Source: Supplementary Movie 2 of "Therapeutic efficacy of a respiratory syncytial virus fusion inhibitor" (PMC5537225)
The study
The authors study JNJ-53718678, a small molecule designed to act on the fusion (F) protein of respiratory syncytial virus (RSV), by structural work, cell infection assays and animal models.

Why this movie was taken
It is part of a live infection assay comparing wild-type virus with two variants carrying one amino-acid change in F, L141W or D489Y. Human A549 lung cells were inoculated in the cold at MOI 1 to synchronise entry. All three image panels are with 10 µM compound: wild type top left, L141W bottom left, D489Y bottom right. Blue: nuclei (NucBlue Live). Orange: cell bodies (CellTracker Orange). Green: GFP made from the recombinant virus (rgRSV224), marking infected cells. Top right: plot of percentage of infected cells (wild type green, L141W purple, D489Y blue, no virus grey); its curves are fully drawn from the first frame, and a red vertical line marks the current time. Images every 60 min from 5 h after infection, for about 48 h; 20x objective, no scale bar. Movie frames outnumber time points, so many repeat.

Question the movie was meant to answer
With 10 µM compound present, does GFP signal appear and change over time in cells given each virus, and do the three cultures differ?

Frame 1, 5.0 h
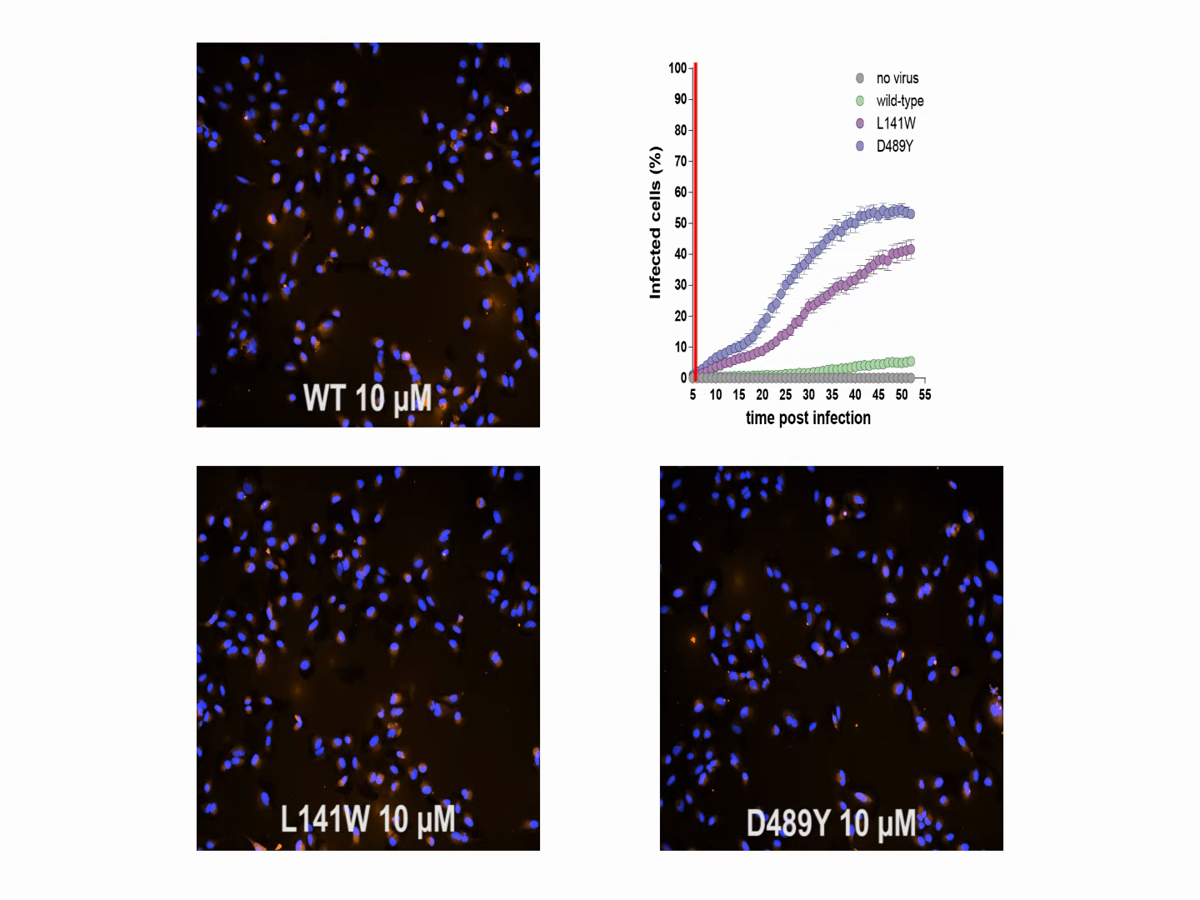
RSV enters an airway cell by merging its envelope with a cell membrane, and its F protein drives that step. F sits on the virion as a spring-loaded prefusion trimer; when triggered, it throws its fusion peptide into the target membrane and refolds, pulling the two membranes together. Cold inoculation lets virions attach while holding back fusion, so warming starts entry nearly together. The released negative-strand genome is then transcribed in the cytoplasm by the viral polymerase, and rgRSV224 makes GFP along with its own proteins, so GFP reports entry plus gene expression. From other work, inhibitors of this class bind a three-fold-symmetric pocket beside the fusion peptide in prefusion F and block its refolding (PMC8475503). L141W lies in the fusion peptide; D489Y is thought to hinder the rearrangement F needs to admit the inhibitor (PMC8475503), although it did not change binding of a related compound (PMC12863690). The test is whether either change lets F work despite 10 µM compound.

At 5 h the three cultures look alike: sparse A549 cells, mostly with separate oval nuclei, CellTracker around them and no clear GFP. At the right edge of the D489Y culture one large cell or clump already holds several nuclei; with no GFP yet, it is probably not a product of infection. The plot's time marker sits where all infected fractions are near zero. This silence cannot yet separate blocked fusion from the ordinary lag, since virus that has entered still needs hours to make enough GFP to see.

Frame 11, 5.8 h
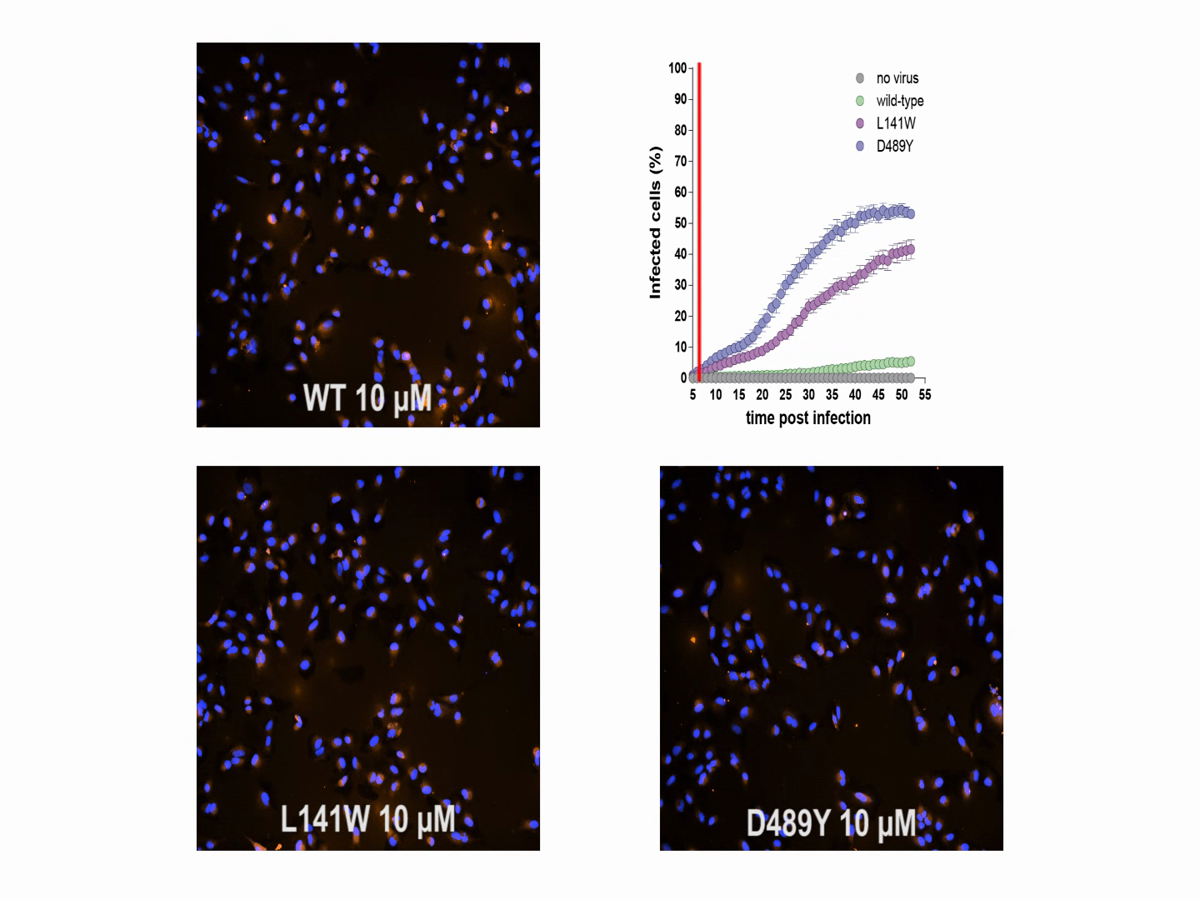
The infection is still in its silent stage in all three cultures. No cell has gained clear GFP, and the A549 nuclei remain separate and in the same places, with CellTracker around them as before. Less than one hourly imaging interval has passed, so these may be repeats of the same image, and the stillness says nothing about how motile the cells are.

The lack of GFP does not yet show that the compound is holding wild-type F in its prefusion form, because the two variants, whose F might escape it, are equally dark. In any cell where F has already fused, the polymerase is probably still building up viral mRNA, with too little folded, mature GFP to see. The plot's marker has moved only slightly, to where every infected fraction is still at most a few percent, so one or two early positive cells could easily be missed in fields this small.

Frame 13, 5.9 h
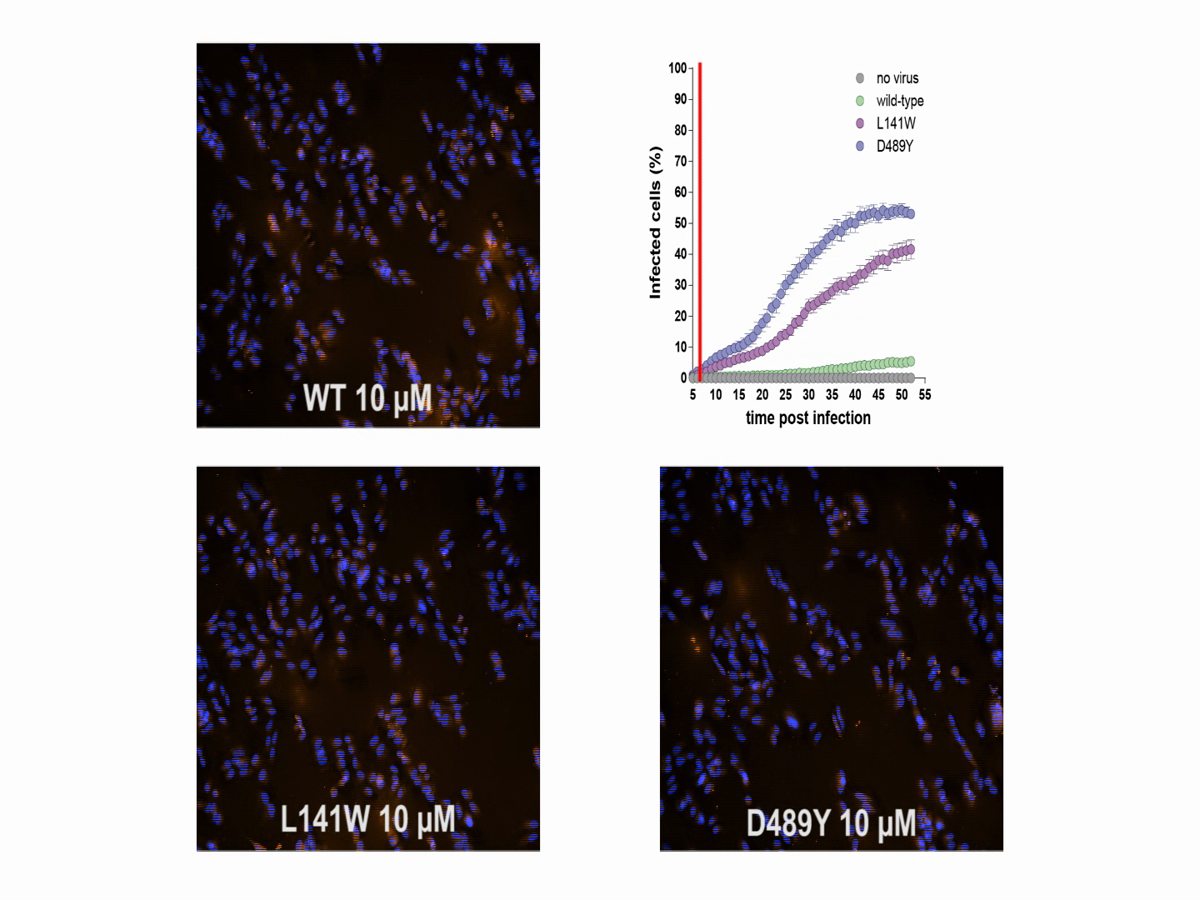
The infection is still silent: no A549 cell shows clear GFP in any of the three cultures, so the frame gives no sign yet of whether the variants' F proteins have escaped the compound. Any genomes already delivered to the cytoplasm are probably still being transcribed, with too little mature GFP to detect.

The nuclei have not multiplied, divided or gathered into syncytia. Their striped, paired outlines come from two successive hourly images interleaved in one frame. Each pair is offset by about the same distance and direction in all three cultures, which points to a small shift of the imaged field rather than to cells migrating together. Apart from that common shift, neighbouring nuclei keep much the same arrangement, so the cells probably moved little over this hour. CellTracker still lies around individual nuclei, with no sign of cell loss or of F-driven cell–cell fusion.

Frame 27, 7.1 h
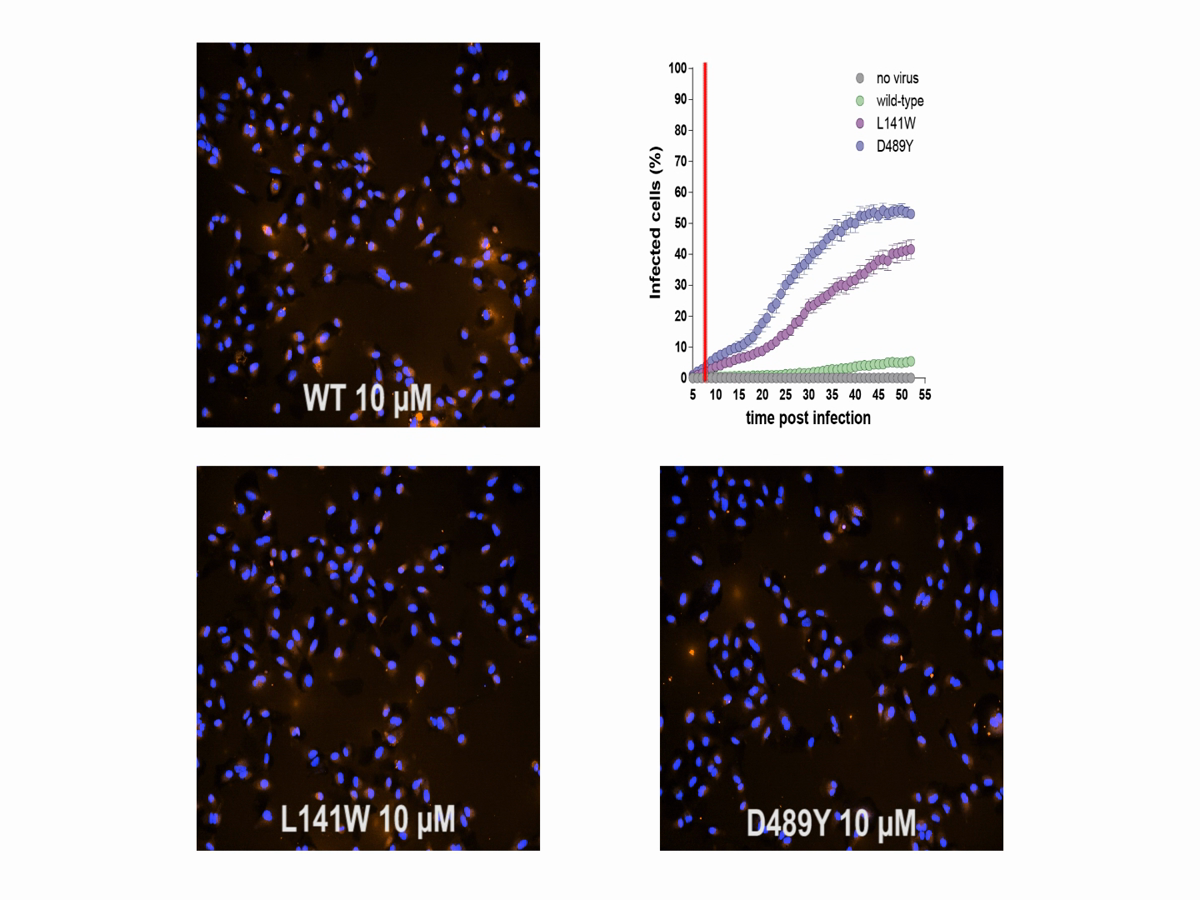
The infection is still in its lag in the imaged cells. A549 cells in all three cultures show no convincing GFP, although the plot's marker has reached roughly 7–8 h, where the two variants' infected fractions are a few percent and wild type stays near zero. If that early gap is real, a few virions with L141W or D489Y F have already fused despite the compound, and their genomes are being expressed. Such cells would be few and dim here, so the images themselves do not yet show escape, nor do they show that wild-type F is held shut.

The nuclei are single ovals again, supporting the earlier reading that the pairs were two interleaved images rather than divisions. Some neighbouring nuclei have shifted slightly relative to one another, probably through ordinary crawling of attached cells. CellTracker remains concentrated beside individual nuclei, and no nuclei have gathered into obvious syncytia. The cells show no marked loss or rounding, so nothing suggests that compound toxicity explains the lack of GFP.

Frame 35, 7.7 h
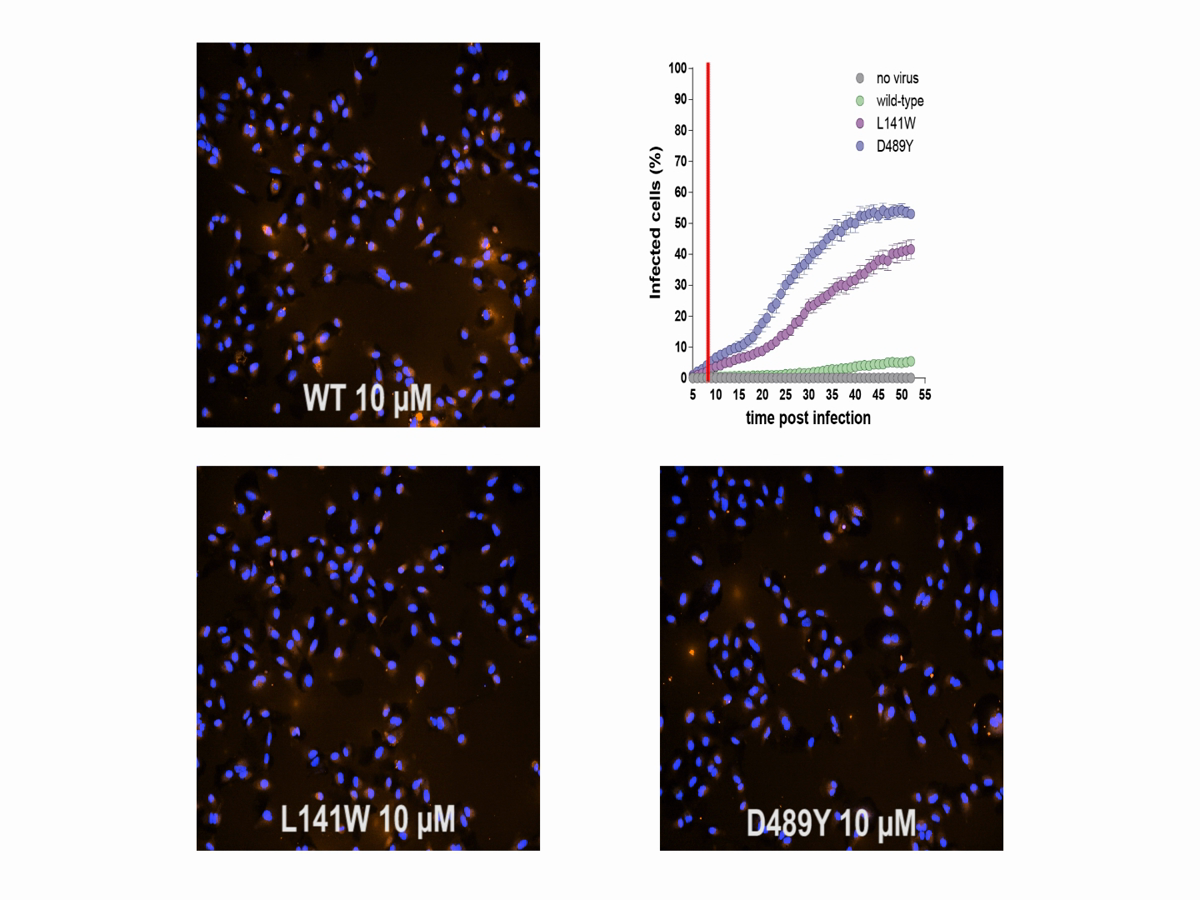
The infection stays in its lag, with no A549 cell in any of the three cultures gaining convincing GFP. Nuclei and CellTracker-stained cell bodies keep the same positions and shapes, so this is the same hourly image repeated. The stillness therefore says nothing about cell movement or about whether viral expression is advancing.

The plot's marker has moved to a little past 8 h, where the measured infected fractions are roughly 4–5% for D489Y, about half that for L141W and near zero for wild type. That ordering fits a small number of virions whose altered F can still fuse with compound present, while wild-type F is mostly held back. A weak wild-type inoculum or slow wild-type gene expression is an unlikely cause: in the authors' companion recording without compound, wild type leads at 8 h with about 13%, against about 9% for each variant. At a few percent here, only a handful of cells in each variant field would be expected to be positive, and their GFP may still be too dim to stand out.

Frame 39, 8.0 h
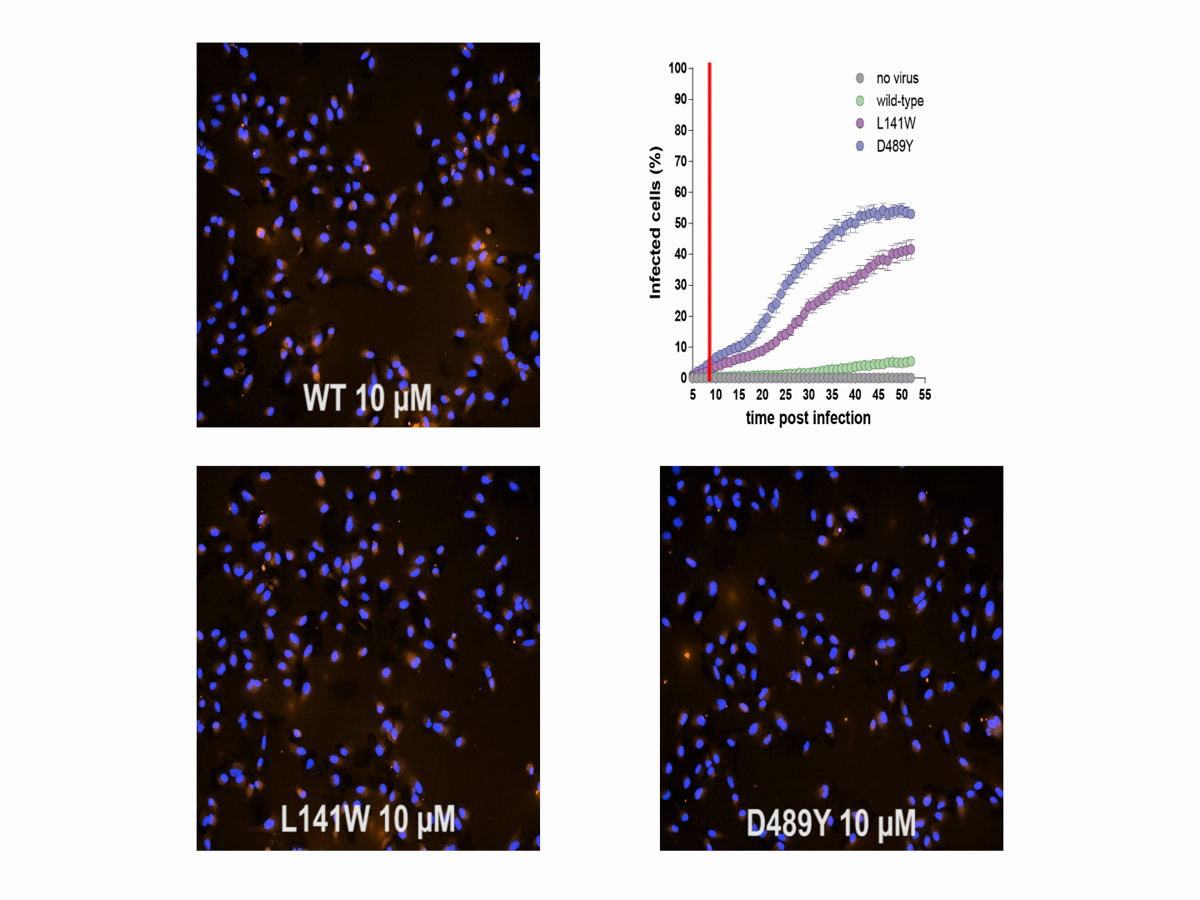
The infection remains in its lag while the host cells carry on as attached, living cells. A new hourly image has arrived: nuclei in all three cultures have moved by a small, mostly shared step, which again suggests a shift of the field. A few neighbours have also changed spacing or tilt, as expected if individual A549 cells crawl slowly. Nuclei mostly stay single and CellTracker stays beside them, so there is no sign of new cell–cell fusion or cell loss.

No cell has convincing GFP. A faint, thin streak between nuclei in the L141W culture could be a dim process of an early infected cell, but it fills no clear cell body and may be debris, so I would not count it unless it brightens.

The plot's marker, now between 8 and 9 h, puts D489Y at about 5%, L141W at about half that and wild type near zero. The images cannot yet confirm that ordering.

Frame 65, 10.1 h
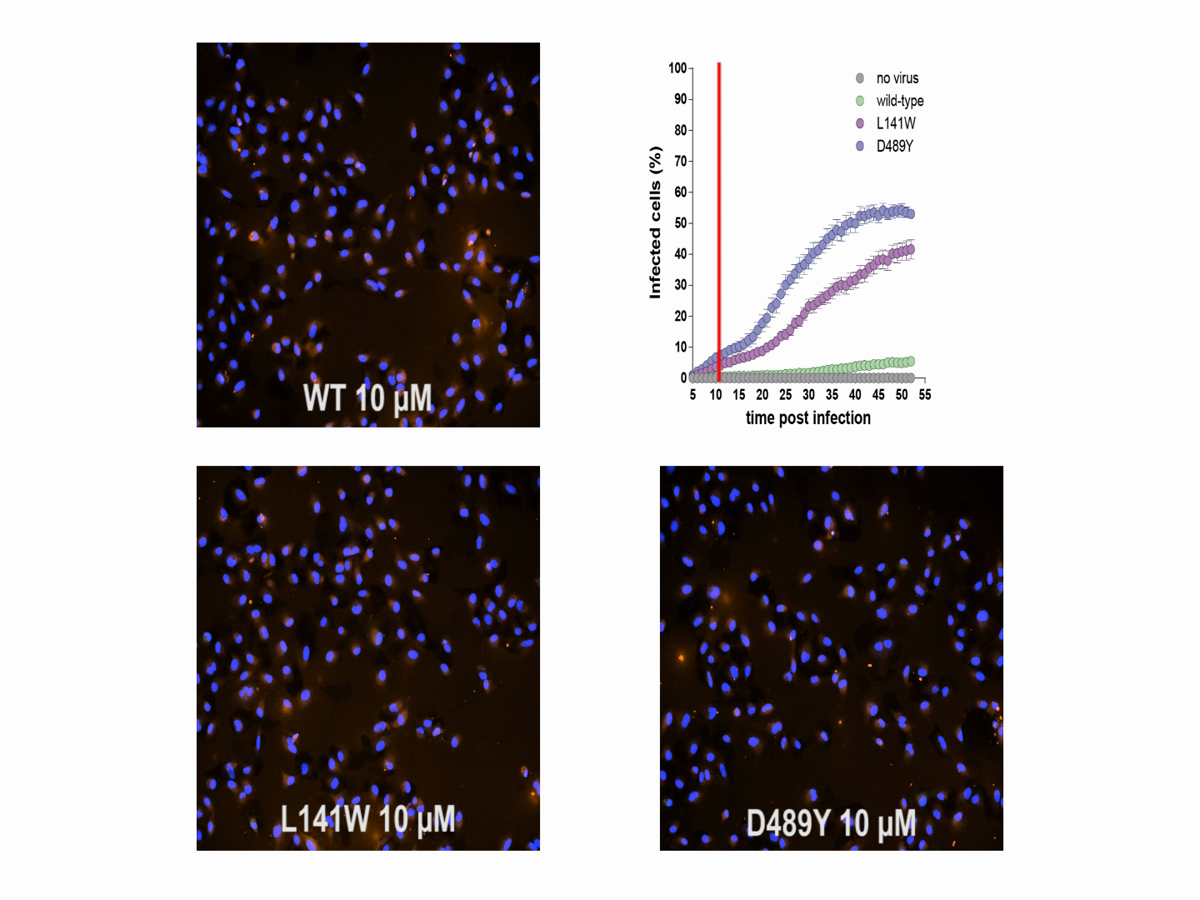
Viral gene expression is just reaching the limit of detection in the two variant cultures. By about 10 h a few D489Y cells, and two or three L141W cells including one at the left edge, carry a faint GFP tint around the nucleus, as expected when newly made reporter begins to mature; it is too weak to count firmly. Wild type shows none. The thin streak in the L141W culture did not brighten or fill a cell, which favours debris.

The A549 cells are still crawling slowly: over two new hourly images, several neighbouring nuclei in each culture changed spacing or tilt, beyond the small shift they share. No new cell–cell fusion or cell loss is evident.

The plot's marker, near 10–11 h, puts D489Y at about 7%, L141W at about 4–5% and wild type near zero. The assay therefore scores more cells than stand out here, which is a display limit rather than a contradiction: in the authors' companion compound-free recording the plot reads about 20% for wild type at this time, yet those cells look just as dark. Escape by the variants' F is now supported by the counts and only hinted at by the images.

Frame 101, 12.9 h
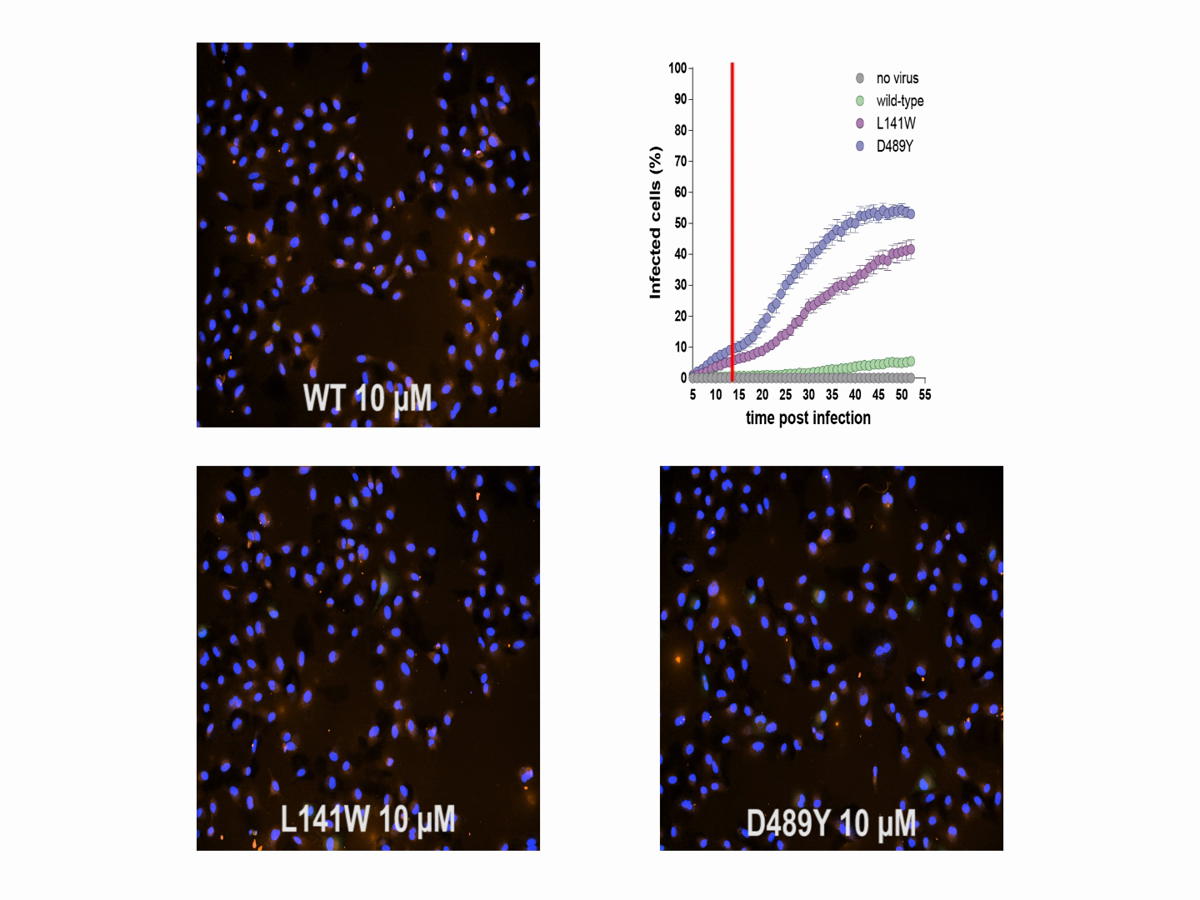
The first infected cells are now making enough GFP to see, and they appear in both variant cultures. In the L141W culture, one elongated cell among the central cluster gains a faint GFP body beside its nucleus from about 11–12 h and strengthens slightly, and about five others carry a fainter tint, including one at the left edge. In the D489Y culture, about a dozen scattered cells show similarly weak GFP around their nuclei. Wild type still shows none that is convincing.

In these cells F has probably fused despite 10 µM compound, and the polymerase has transcribed the delivered genome long enough for GFP to build up. The dim, gradual onset fits accumulating reporter. These are probably first-round infections rather than spread: in A549 cells progeny virus is first detected only at about 12 h in other work (PMC5142808).

The plot agrees: near 13–14 h, D489Y is about 9%, L141W about 6% and wild type below about 1%. With some 130 nuclei in each variant field, a dozen and half a dozen positives match those fractions. No new syncytia are evident.

